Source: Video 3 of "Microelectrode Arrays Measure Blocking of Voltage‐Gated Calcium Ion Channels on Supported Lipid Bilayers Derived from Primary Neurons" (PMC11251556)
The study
The authors collect membrane vesicles (blebs) from neuron-like cells and primary neurons, fuse them into supported lipid bilayers on PEDOT:PSS microelectrodes, and use these to test a calcium channel blocker.

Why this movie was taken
To watch the vesiculation treatment on live cultures. Cortical cells from postnatal day 1 rats, cultured about 14–21 days, are incubated in blebbing buffer (calcium, HEPES, NaCl, 25 mM formaldehyde, 2 mM DTT). Label-free brightfield images from an Incucyte; no fluorescent marker, so grey levels report only optical contrast. Single panel, field 0.88 x 0.65 mm, scale bar 200 µm. The printed clock runs from 0 to 3 h 20 min, probably one frame every 20 min.

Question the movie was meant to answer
What happens to the cells and their surfaces during incubation in this buffer, where, and when?

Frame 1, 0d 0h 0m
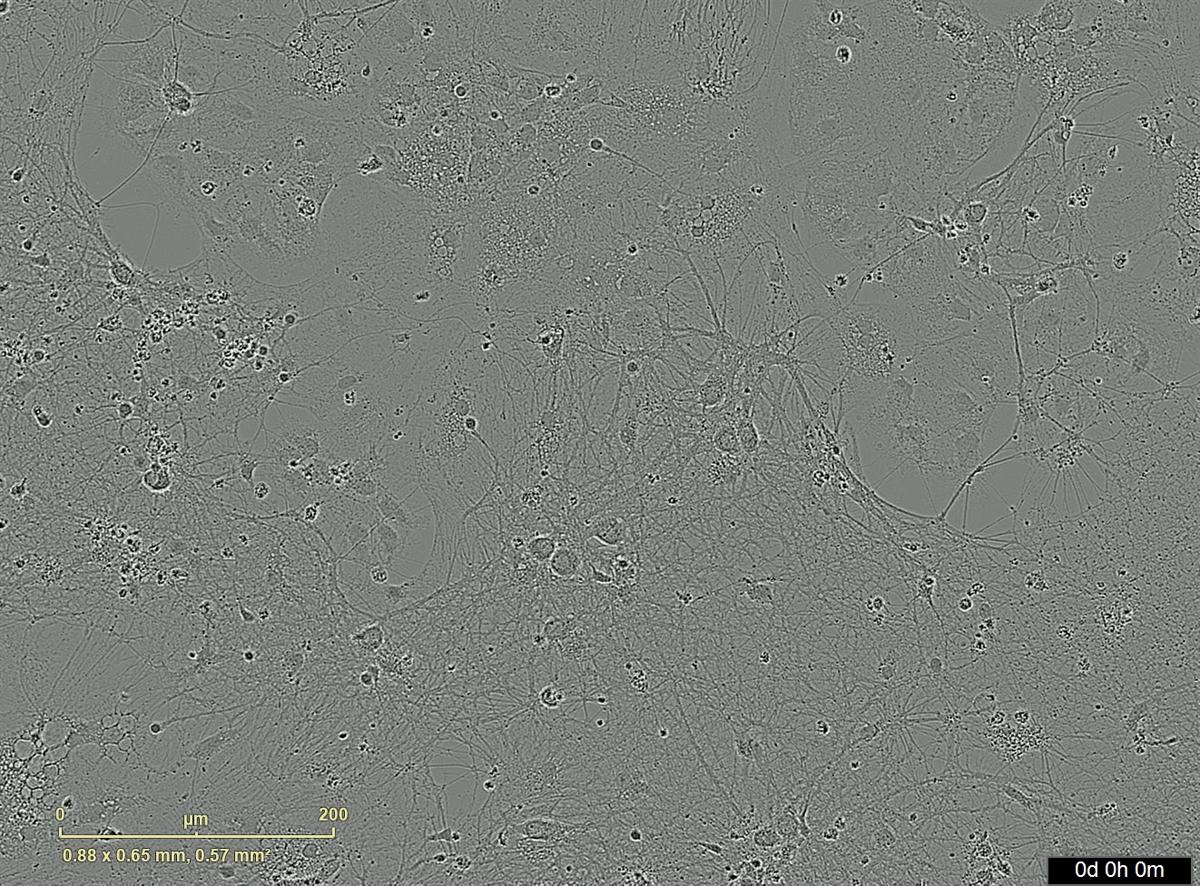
Rat cortical neurons and glia share this culture: neurons have spun a dense mesh of thin neurites, gathered in places into taut bundles that bridge cell-free gaps, while broad, flat cells with granular centres, probably astrocytes, spread beneath and between them. Each cell's plasma membrane is normally pinned to the actin cortex by linker proteins, which resists the cell's internal pressure; in living neurons the membrane also carries the calcium channels the authors want to harvest. The blebbing buffer attacks that attachment. From work on other cells, formaldehyde crosslinks proteins and DTT reduces disulfides, and together, with calcium, they let patches of membrane lift off the cortex, swell with cytosol and sometimes pinch free as giant vesicles, although the exact mechanism is unsettled.

At clock zero the network is still intact: neurites run continuous between somata, flat cells keep their spread outlines, and large smooth blebs are not widespread. The culture is not pristine, however. Clusters of small refractile bodies sit among the neurites, probably debris or dying cells from weeks in culture, and one patch of cells near the lower-left edge already looks foamy with rounded, vacuole-like compartments. These existing round structures are the baseline, so only new or growing spheres can be credited to the buffer.

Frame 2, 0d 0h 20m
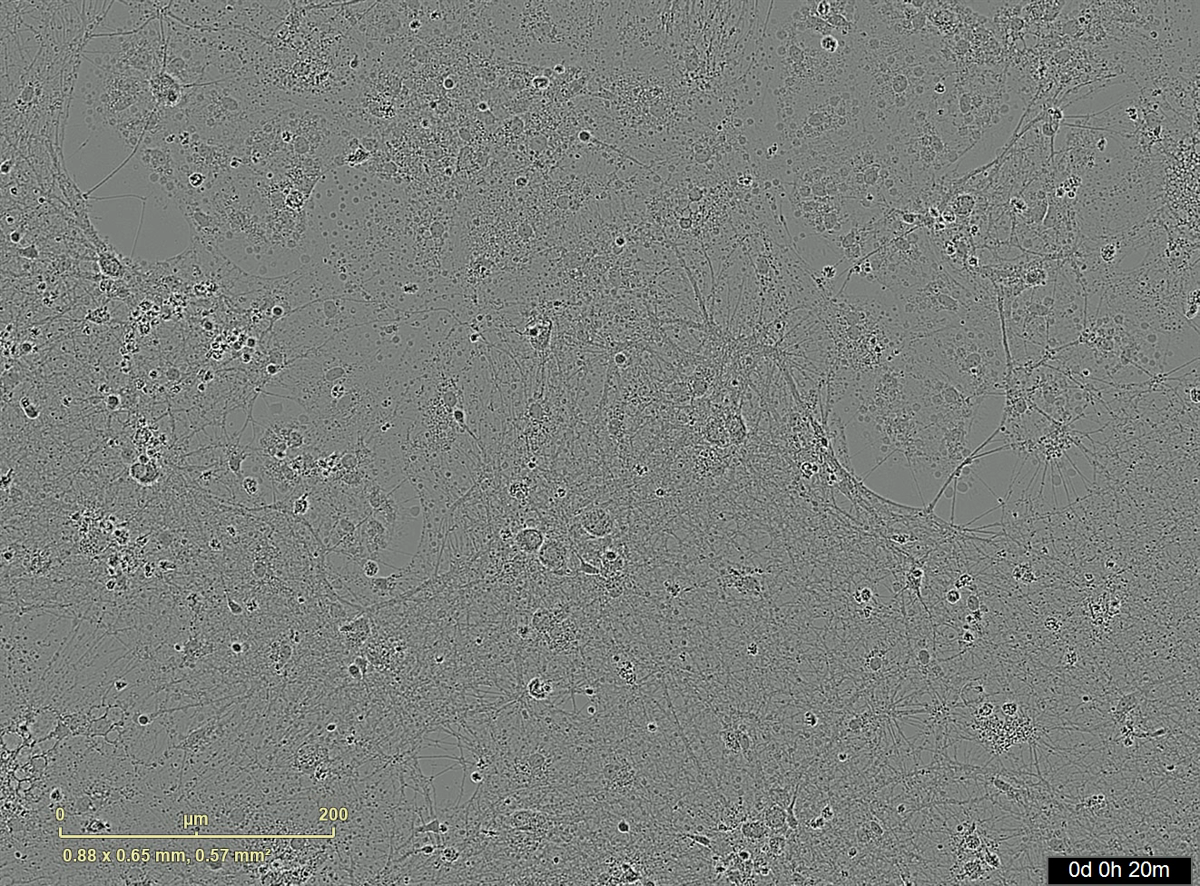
The flat, probably astrocytic cells have responded within the first 20 minutes: their membrane is now probably lifting off the actin cortex as blebs. Their smooth, thin sheets are peppered with new round bodies a few micrometres wide, and larger ones, up to about 8 µm, crowd around the granular cell centres. The cell-free gaps stay mostly clear, apart from single spheres beside a neurite loop and against the right-hand neurite bundle, so most spheres arise on cells rather than settling from the buffer. Their pale, uniform interiors fit membrane filled with dilute cytosol, though brightfield alone cannot exclude swollen vacuoles inside the cells.

The flat cells blister without rounding up, and the thick neurite bundles still span the gaps, but neurites are not untouched. Many fine neurites look fainter and more dotted while the image as a whole stays as sharp, so early beading or thinning is more likely than a focus change. The bend of a thin, kinked filament in the upper-left gap has also moved about 5 µm away from the neighbouring flat cell, as if tension is pulling it off a weakening attachment. The fixative has therefore not yet locked everything. Release of spheres is not yet shown.

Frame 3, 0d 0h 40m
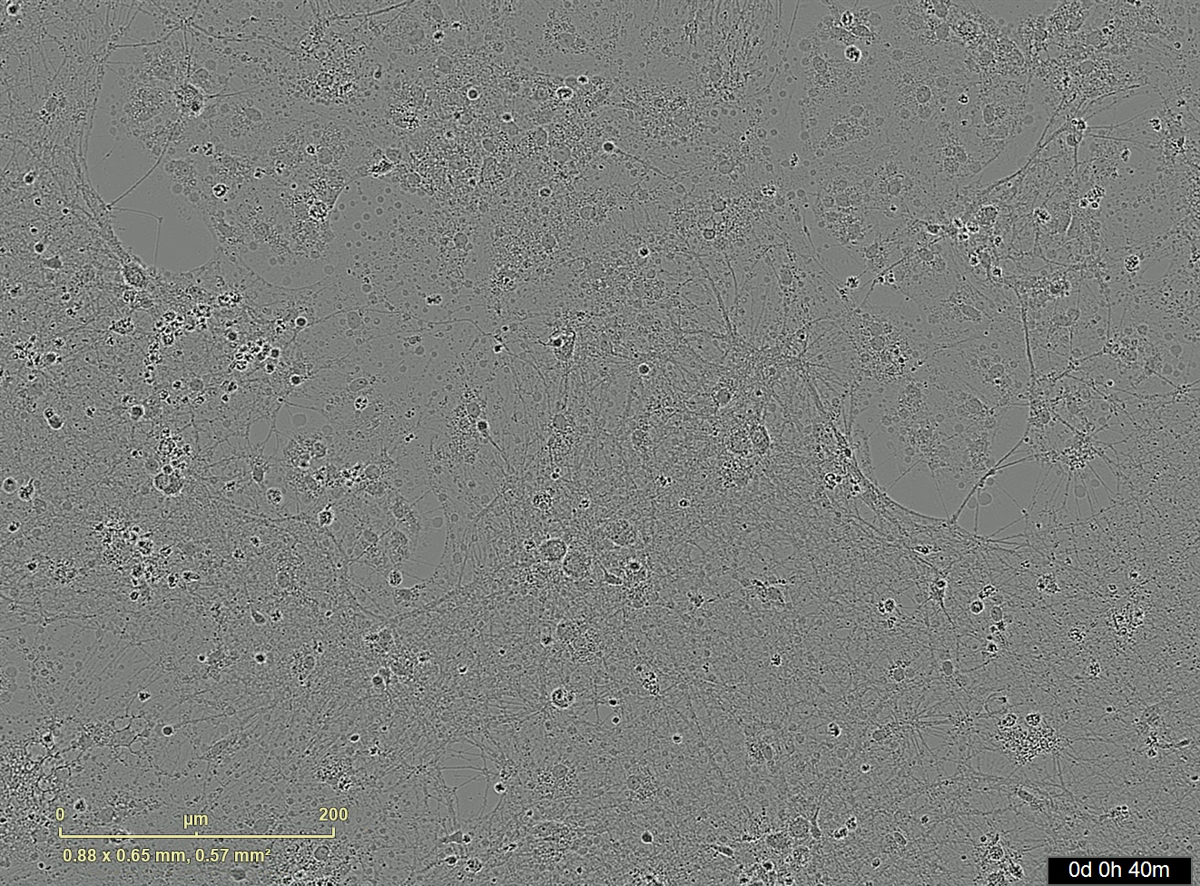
The blebs on the flat, probably astrocytic cells are now coarsening. On the smooth sheet beside the upper-left gap, the fine peppering has thinned while established spheres grow in place, several from about 3.5 to 4.5 µm. In the clear pocket beside a loop of neurites, one sphere widens from about 8 to 9.4 µm. On a flat cell in the right-hand gap, a cluster of four blebs becomes three as the largest enlarges, so neighbours may be merging or small blebs may be emptying into large ones. Pale spheres 4–5 µm wide also now stand out across the dense neurite mesh, where few were resolvable before; they could belong to neurites or to flat cells beneath.

The framework is only partly holding still. Thick neurite bundles and flat-cell margins keep their shape, but the kinked filament's bend has shifted another 8 µm or so and its arms are shorter and straighter, so this process still carries tension and is not yet fixed in place. At the lower-left edge, the foamy cells' rounded compartments have fainter outlines, yet most are still there, so they have not collapsed. The upper-left gap stays clear of free spheres, so release is still unproven.

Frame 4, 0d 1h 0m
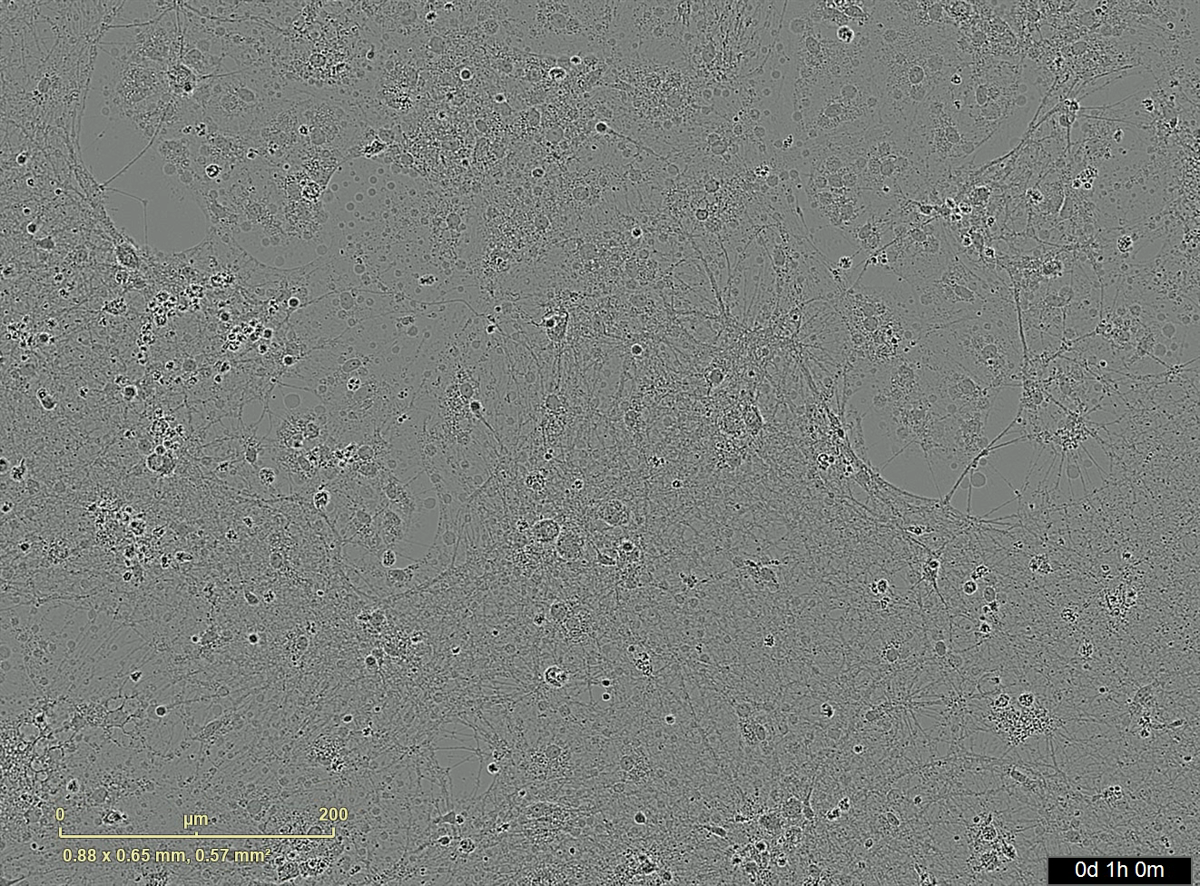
The blebs on the flat, probably astrocytic cells keep enlarging while their number falls locally. On the smooth sheet beside the upper-left gap, many spheres hold their places and widen slightly, from about 4.5 to 5 µm, while the fine dots between them thin further. The sphere beside the neurite loop reaches about 11 µm. On the flat cell in the right-hand gap, a cluster of three blebs has become a single sphere about 9 µm wide, which looks like coalescence, although small blebs emptying into a large one through the shared cell body would end the same way. Keeping their places suggests that many blebs are still tethered and fed by their cells.

The refractile clusters among the neurites barely change, which supports reading them as pre-existing debris or dying cells and shows that the spheres' growth is not a focus effect. Thick bundles keep their shape, but the bend of the kinked filament moves a further 7 µm and its arms are now almost straight. The likeliest cause is tension along the filament taking up slack after it lost its side attachment to the flat cell. The upper-left gap stays essentially free of loose spheres, so widespread release is still not shown.

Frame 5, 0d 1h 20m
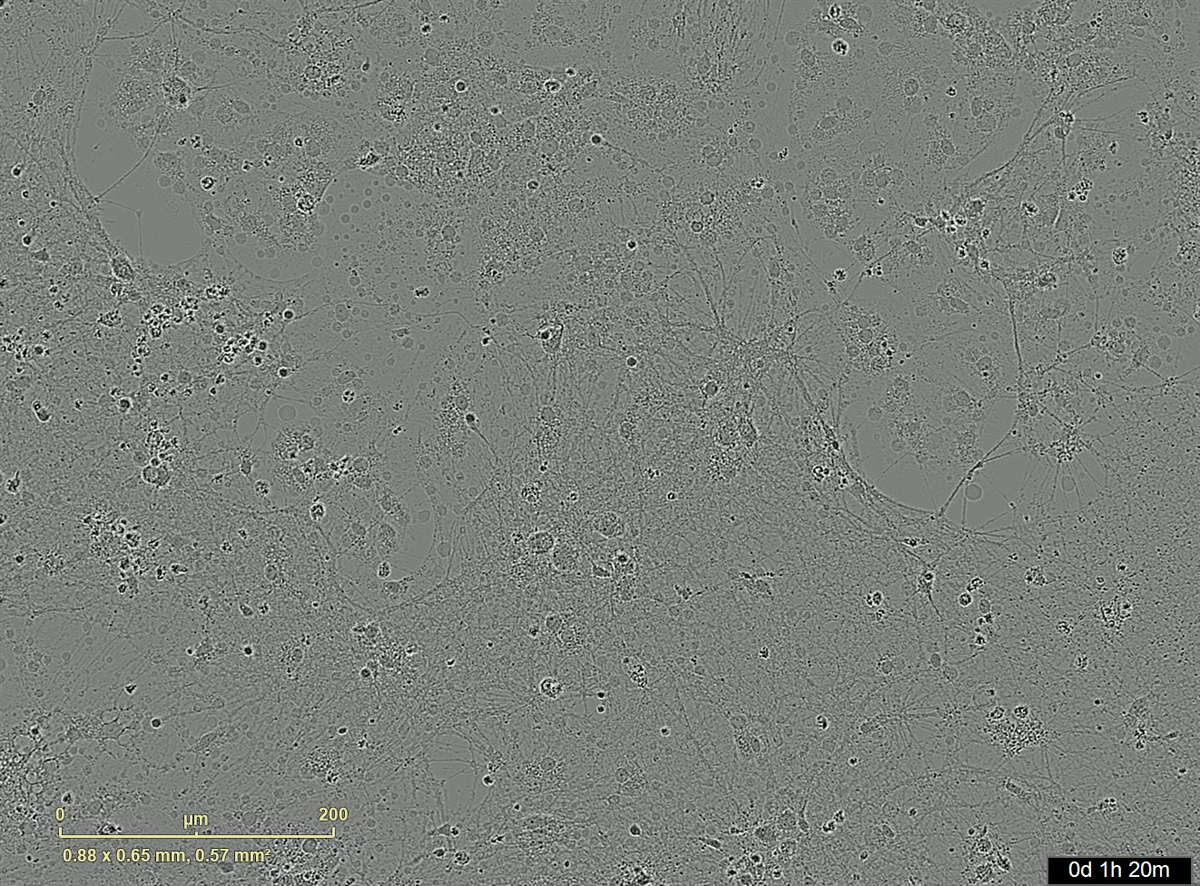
The flat, probably astrocytic cells continue to coarsen their blebs, with no new wave of blebbing. On the smooth sheet beside the upper-left gap, the larger spheres widen to roughly 5.5–6 µm while the dots around them thin again. They keep their relative positions after the whole-field shift, so they are probably still held to the cell surface. The sphere beside the neurite loop reaches about 12 µm. Membrane and cytosol may be passing from small blebs to large ones, directly or through the cell beneath.

Against the thick neurite bundle crossing the right-hand gap, a pale sphere grows from about 10.5 to 12 µm, while a smaller sphere on the other side of the adjacent thin neurite disappears. The lost bleb may have merged, drained back or detached; its parent cell is unclear, so neuronal membrane may contribute here. In the same gap, part of a fine diagonal neurite fades away, leaving a stub, so the thinnest processes are breaking or thinning even as bundles and flat-cell margins hold. The kinked filament in the upper-left gap has stopped moving, which fits fixation now having stiffened it, or simply that it is pulled taut. Bulk release remains unproven.

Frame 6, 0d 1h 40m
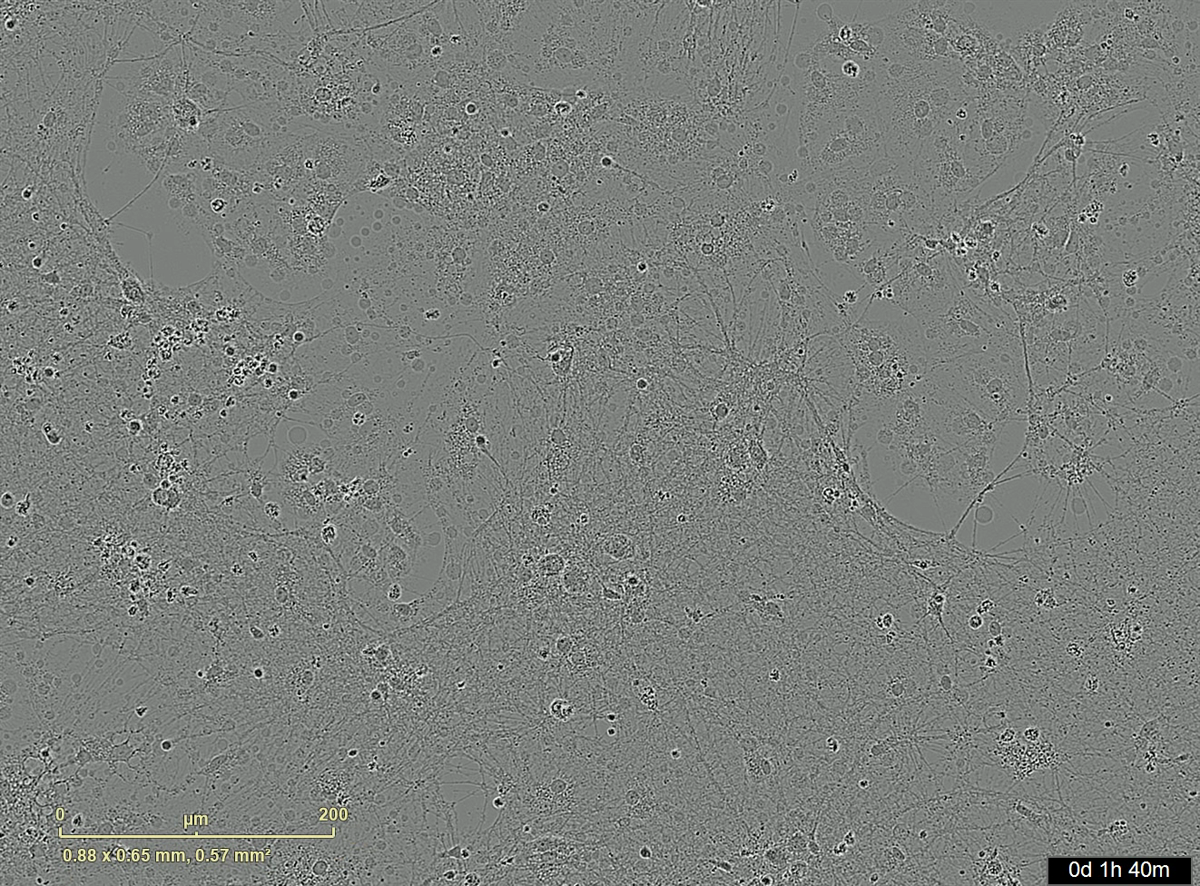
The larger blebs keep filling steadily while holding their places, with no new burst and no visible mass release. In the clear pocket beside the neurite loop, the pale sphere widens from about 12 to 13 µm; if it is round, that is roughly a quarter more volume in 20 minutes. The largest sphere on the smooth sheet beside the upper-left gap grows from about 6 to 7 µm, and the one against the right-hand bundle also broadens slightly. Refractile bodies nearby do not widen, so focus is not the cause. Free vesicles would probably drift over 20 minutes, so these spheres are more likely tethered to a cell or stuck to the substrate.

Growth is not shared equally. At the margin of the upper-left gap, the outer of two neighbouring spheres has begun to shrink slightly while the inner one grows. Smaller membrane spheres need a higher internal pressure at the same tension, so a small bleb connected to a larger one would tend to empty into it; that is a plausible reading, not something brightfield reports. The kinked filament, thick bundles and flat-cell margins keep their arrangement.

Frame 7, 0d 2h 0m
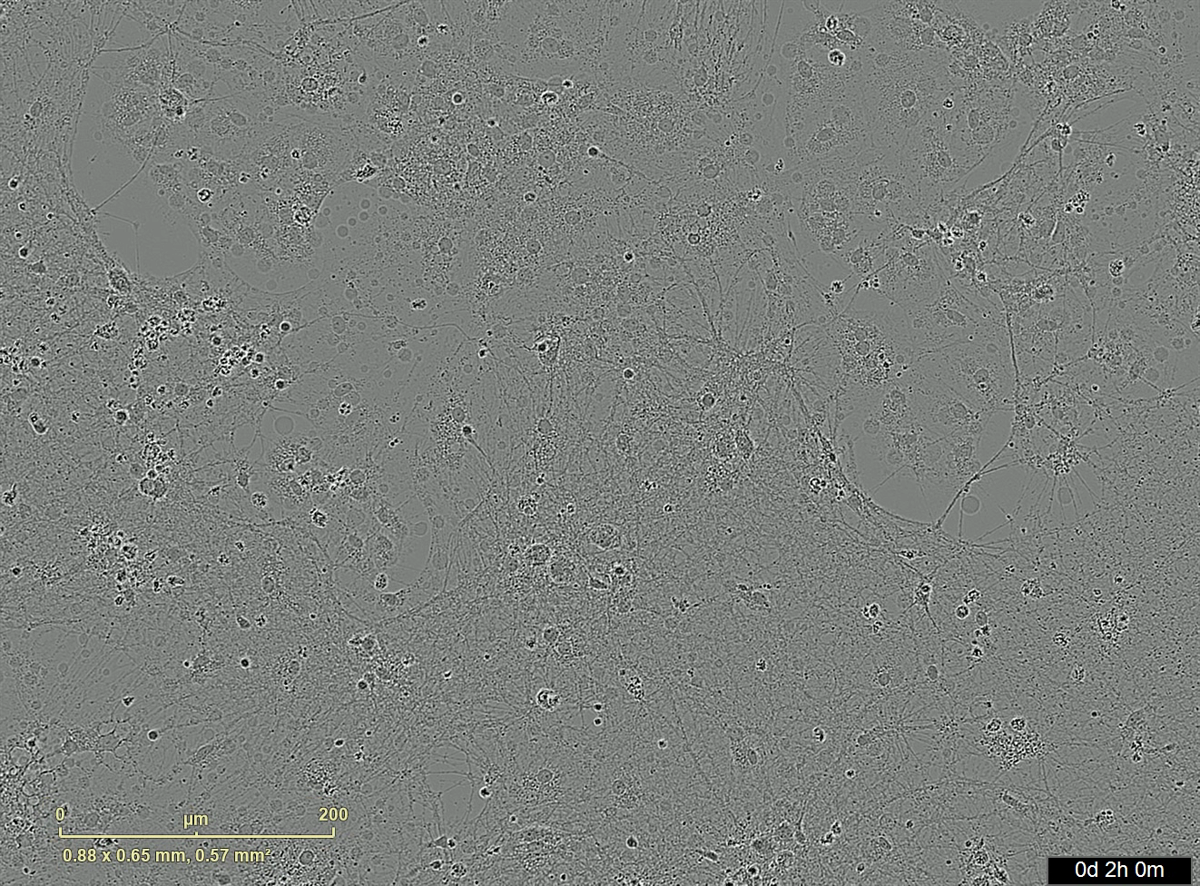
The blebs are now visibly competing: large ones keep filling while some smaller neighbours collapse. At the margin of the upper-left gap, the outer sphere of a neighbouring pair shrinks from about 7 µm to a dark dot of roughly 3 µm, while the inner one grows to about 10 µm. A sphere that shrinks in place has not drifted away. It has probably emptied back into its cell, perhaps feeding its neighbour through the shared cytoplasm, although leakage through its membrane would look similar.

The sphere beside the neurite loop broadens from about 13 to 14 µm and the one against the right-hand bundle from about 12.5 to 13 µm, both without moving. A sealed vesicle has little spare area to expand, so continued growth implies a membrane supply, most simply an open neck to a parent cell or fusion with small blebs. The sphere in the curved clear area changes little. A compact, probably neuronal soma right of the pocket keeps its tapering process and shows no large bleb, hinting that the flat cells yield more large blebs here. Thick neurites and cell margins hold their shape, and bulk release remains unproven.

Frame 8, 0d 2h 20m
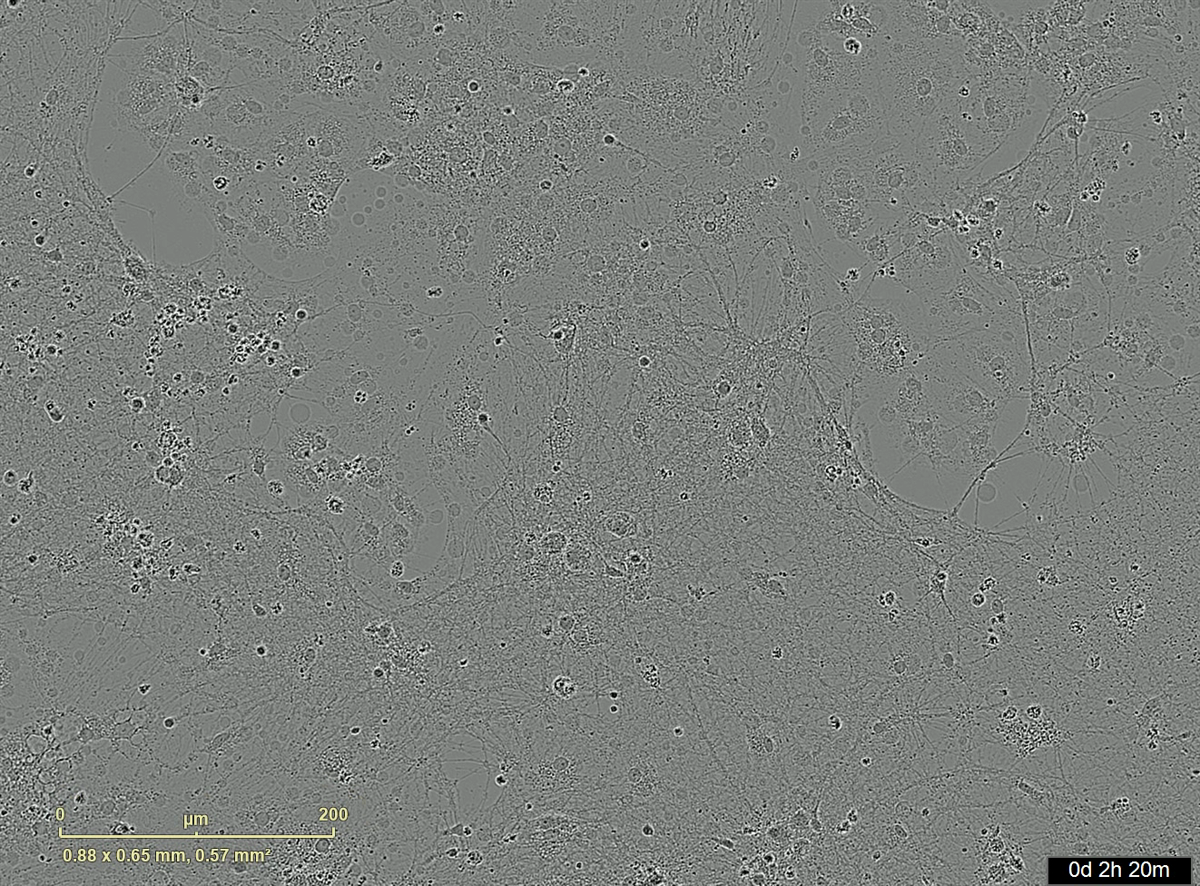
The large blebs are still growing slowly, so the system has not reached a plateau. The sphere in the pocket beside the neurite loop widens from about 14 to 14.5 µm, and the largest sphere on the smooth sheet beside the upper-left gap from about 8 to 8.5 µm, each keeping its place. On that same sheet, a smaller neighbour stops holding its size and shrinks from about 5.5 to 5 µm. At the gap margin, the dark dot left by the sphere that collapsed in the previous interval has gone.

Large spheres growing while small ones shrink on the same cell resembles ripening in a connected set of bubbles: the small, high-pressure blebs empty and the large, low-pressure ones gain. If so, many necks are still open and cytosol still flows beneath the membrane, two hours into fixation. A change in focus would not widen one sphere and narrow its neighbour. The sphere in the curved clear area barely changes, perhaps because its supply has run out or its neck has closed. Thick neurites and flat-cell margins stay in register, consistent with crosslinked cytoskeleton and adhesions. Vesicles that have already drifted out of focus would be missed.

